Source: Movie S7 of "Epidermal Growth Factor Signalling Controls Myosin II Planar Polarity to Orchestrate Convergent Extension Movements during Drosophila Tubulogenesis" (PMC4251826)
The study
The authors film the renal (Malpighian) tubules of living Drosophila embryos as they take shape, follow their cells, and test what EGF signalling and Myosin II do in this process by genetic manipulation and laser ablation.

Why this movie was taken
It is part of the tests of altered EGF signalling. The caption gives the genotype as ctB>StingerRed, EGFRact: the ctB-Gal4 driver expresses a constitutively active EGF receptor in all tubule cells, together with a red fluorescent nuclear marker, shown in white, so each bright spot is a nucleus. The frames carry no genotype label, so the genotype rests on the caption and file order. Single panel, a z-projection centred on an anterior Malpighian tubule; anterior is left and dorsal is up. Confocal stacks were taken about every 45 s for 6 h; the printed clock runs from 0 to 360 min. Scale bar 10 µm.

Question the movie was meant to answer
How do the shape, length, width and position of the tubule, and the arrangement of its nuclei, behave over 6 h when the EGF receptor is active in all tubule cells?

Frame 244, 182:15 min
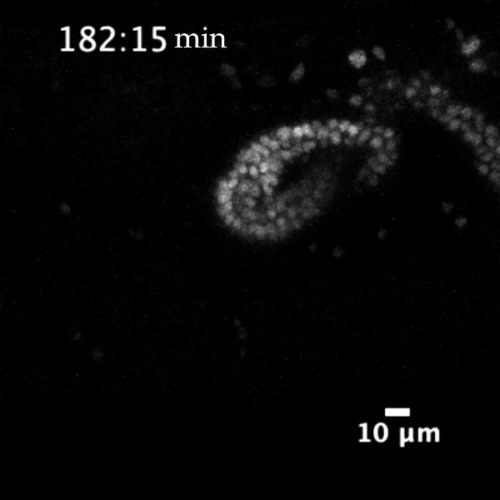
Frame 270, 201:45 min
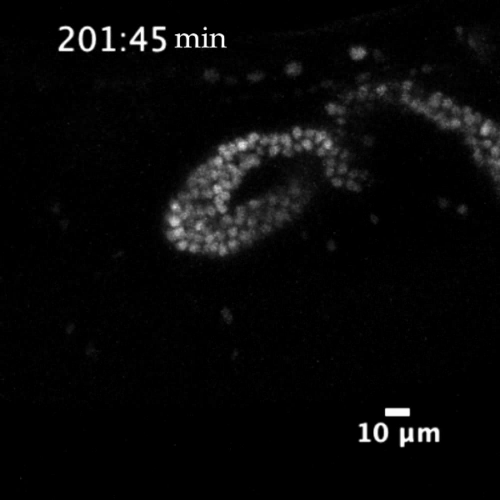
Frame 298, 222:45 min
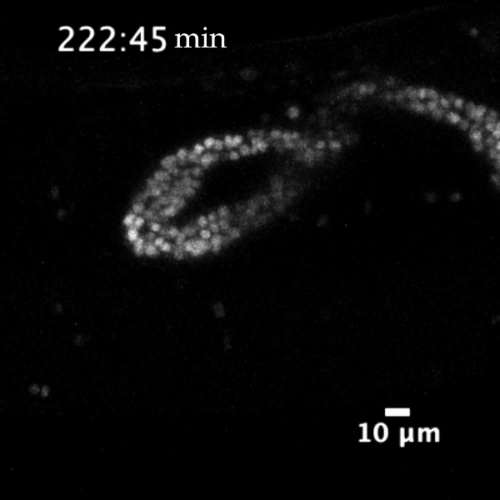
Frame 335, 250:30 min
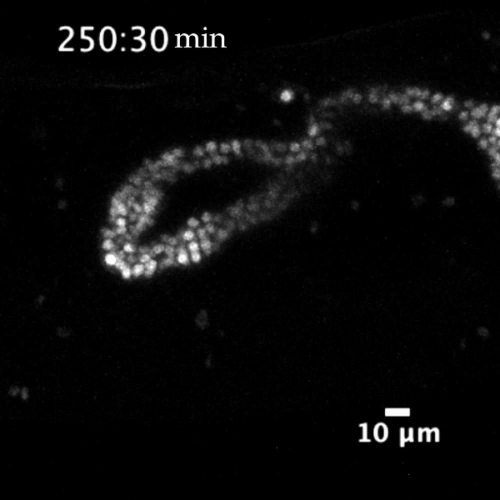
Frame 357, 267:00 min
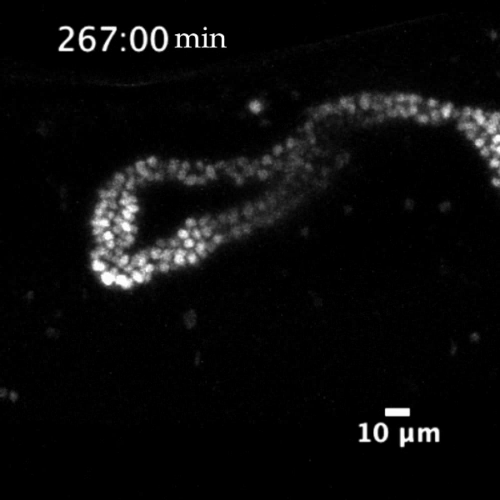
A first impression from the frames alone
A stout front persists between two slender stretches of the same tube. Seen: the distal limb thins to about two nuclei across by about 182-222 min, and a slender neck is clear on the proximal limb by the end, but the front stays about 18-20 µm wide with several nuclei abreast to 360 min. By the caption every cell carries the same active receptor, so a uniform signal does not give a uniform result. Inference: cells near the tip may keep another cue, the bend may hinder cell exchange, or the front may hold more cells. In normal tubules, intercalation leaves about two cells around the lumen.

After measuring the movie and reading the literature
Only the tip stretch thins; front stays thick
In one fly embryo whose kidney tubule has a growth signal switched on in every cell, the stretch nearest the tip becomes thin while the bend stays several cells wide; the source paper already reports this tip-only rearrangement, and why it is spared is not settled by the movie.

The pattern is real in this one tubule. The limb leading to the tip is about 9 µm wide, with two nuclei abreast, while the leading front is 17-18 µm between 223 and 304 min. The order holds in 4 of 4 frames and at all three thresholds. The last frame is less secure, because the distal limb folds against the front. Saturation comes later than the difference.

Three corrections matter. The tube already tapered toward the tip in the first hour, 10-13 µm against about 19 µm, so the front mostly fails to thin and the distal limb narrows only modestly. The ventral stretch beside the front is also thick. The proximal neck becomes thin only late, about 13 to 10 µm, and I did not follow the same cells.

No independent movie of this genotype exists. Movie S8 is a 4D reconstruction of this same tubule. By eye, about 7 of its 38 tracked cells form a slender file by 241 min, while most others remain clustered at the front. So projection does not create the contrast. In the single control embryo the bend thins to 9.5 and then 7.1 µm, so a bend alone does not prevent thinning there.

The authors propose that cells near the ligand source still intercalate at near wild-type rate, 37 min in 10 distal cells, while overall movement falls. Fig. 3F' marks the file, and Fig. 4G shows another EGFR-active tubule with a thin tip stretch and a bulge. Fig. S1C and S1F do not show it clearly, so it may not be universal.

The cause is untested, and some evidence goes against a residual ligand cue. The dominant-negative receptor movie also has a slender distal stretch. In Fig. 4G the polarity marker appears spread around cells in the thin stretch too, in my reading of one image. Tip-ablation results differ with stage: ablation at late stage 12 stopped elongation in the source paper, whereas at stage 13 tubules still elongated in PMC3898071. I therefore give the ligand account about 50%, and an early taper with pull on the anchored tip about 30%.

The decisive tests, ablating the tip and imaging membranes and Myosin in EGFR-active tubules, cannot be run here. What remains outside the paper is the width by segment and a late proximal neck in one embryo, which fits its suggestion that proximal cells rearrange by another route. The central contrast is already published, so the score is low.

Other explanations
1) Initial taper plus an EGFR-independent pull on the anchored tip, about 30%. For: taper at 0-45 min; thin distal stretch in EGFRDN; tip cells anchor to alary muscles. Against: tracked green and red cells do rearrange in S8, and the paper found elongation failed after late stage 12 tip ablation; however, stage 13 ablation in PMC3898071 left elongation intact, which weakens that argument. 2) The bend or kink identity hinders exchange, about 10%. Kink cells alone activate the Dpp pathway, but the control kink thins in 2 of 2 frames measured in one embryo; not excluded in EGFRact. 3) More cells at the front, about 5%: not counted in 3D, division not scored; the paper sees no added cell death. 4) Projection, folding or saturation, about 5%: S8 shows a multi-cell front in 3D, but late widths are exaggerated. Late neck: force from tethering, as the paper suggests for the proximal half; untested here.

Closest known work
PMC4251826 (source, opened; nearest): same embryo, same distal-versus-rest contrast and explanation; left over are only segment widths and a late proximal neck. PMC3898071 (passages opened): tip anchorage; tubules elongate after stage 13 tip ablation, kink loosens; not EGFRact. PMC2941037 (passages opened): kink cells alone respond to Dpp; convergent extension intact without BMP or PVF; not EGFRact. PMC9437309 (passages opened): ctB>lambda-top, distal Dac cell number not significantly changed (p = 0.087); identity, not width.

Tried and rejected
Saturation as cause of the wide front (difference present at frame 298). Distance-transform width as sole measure. Control distal lines in a check left the tube; redrawn in a check (6.1 and 6.6 µm), though some frame-298 profiles still cross the other limb. EGFRDN limb width (9.5 µm; quartiles 6.5-9.8) was not used as a comparison of thickness, because gaps between nuclei may cut profiles short; as it stands it goes against a simple 'loss of graded signal means thick' reading. Four literature searches found no separate report of front width.

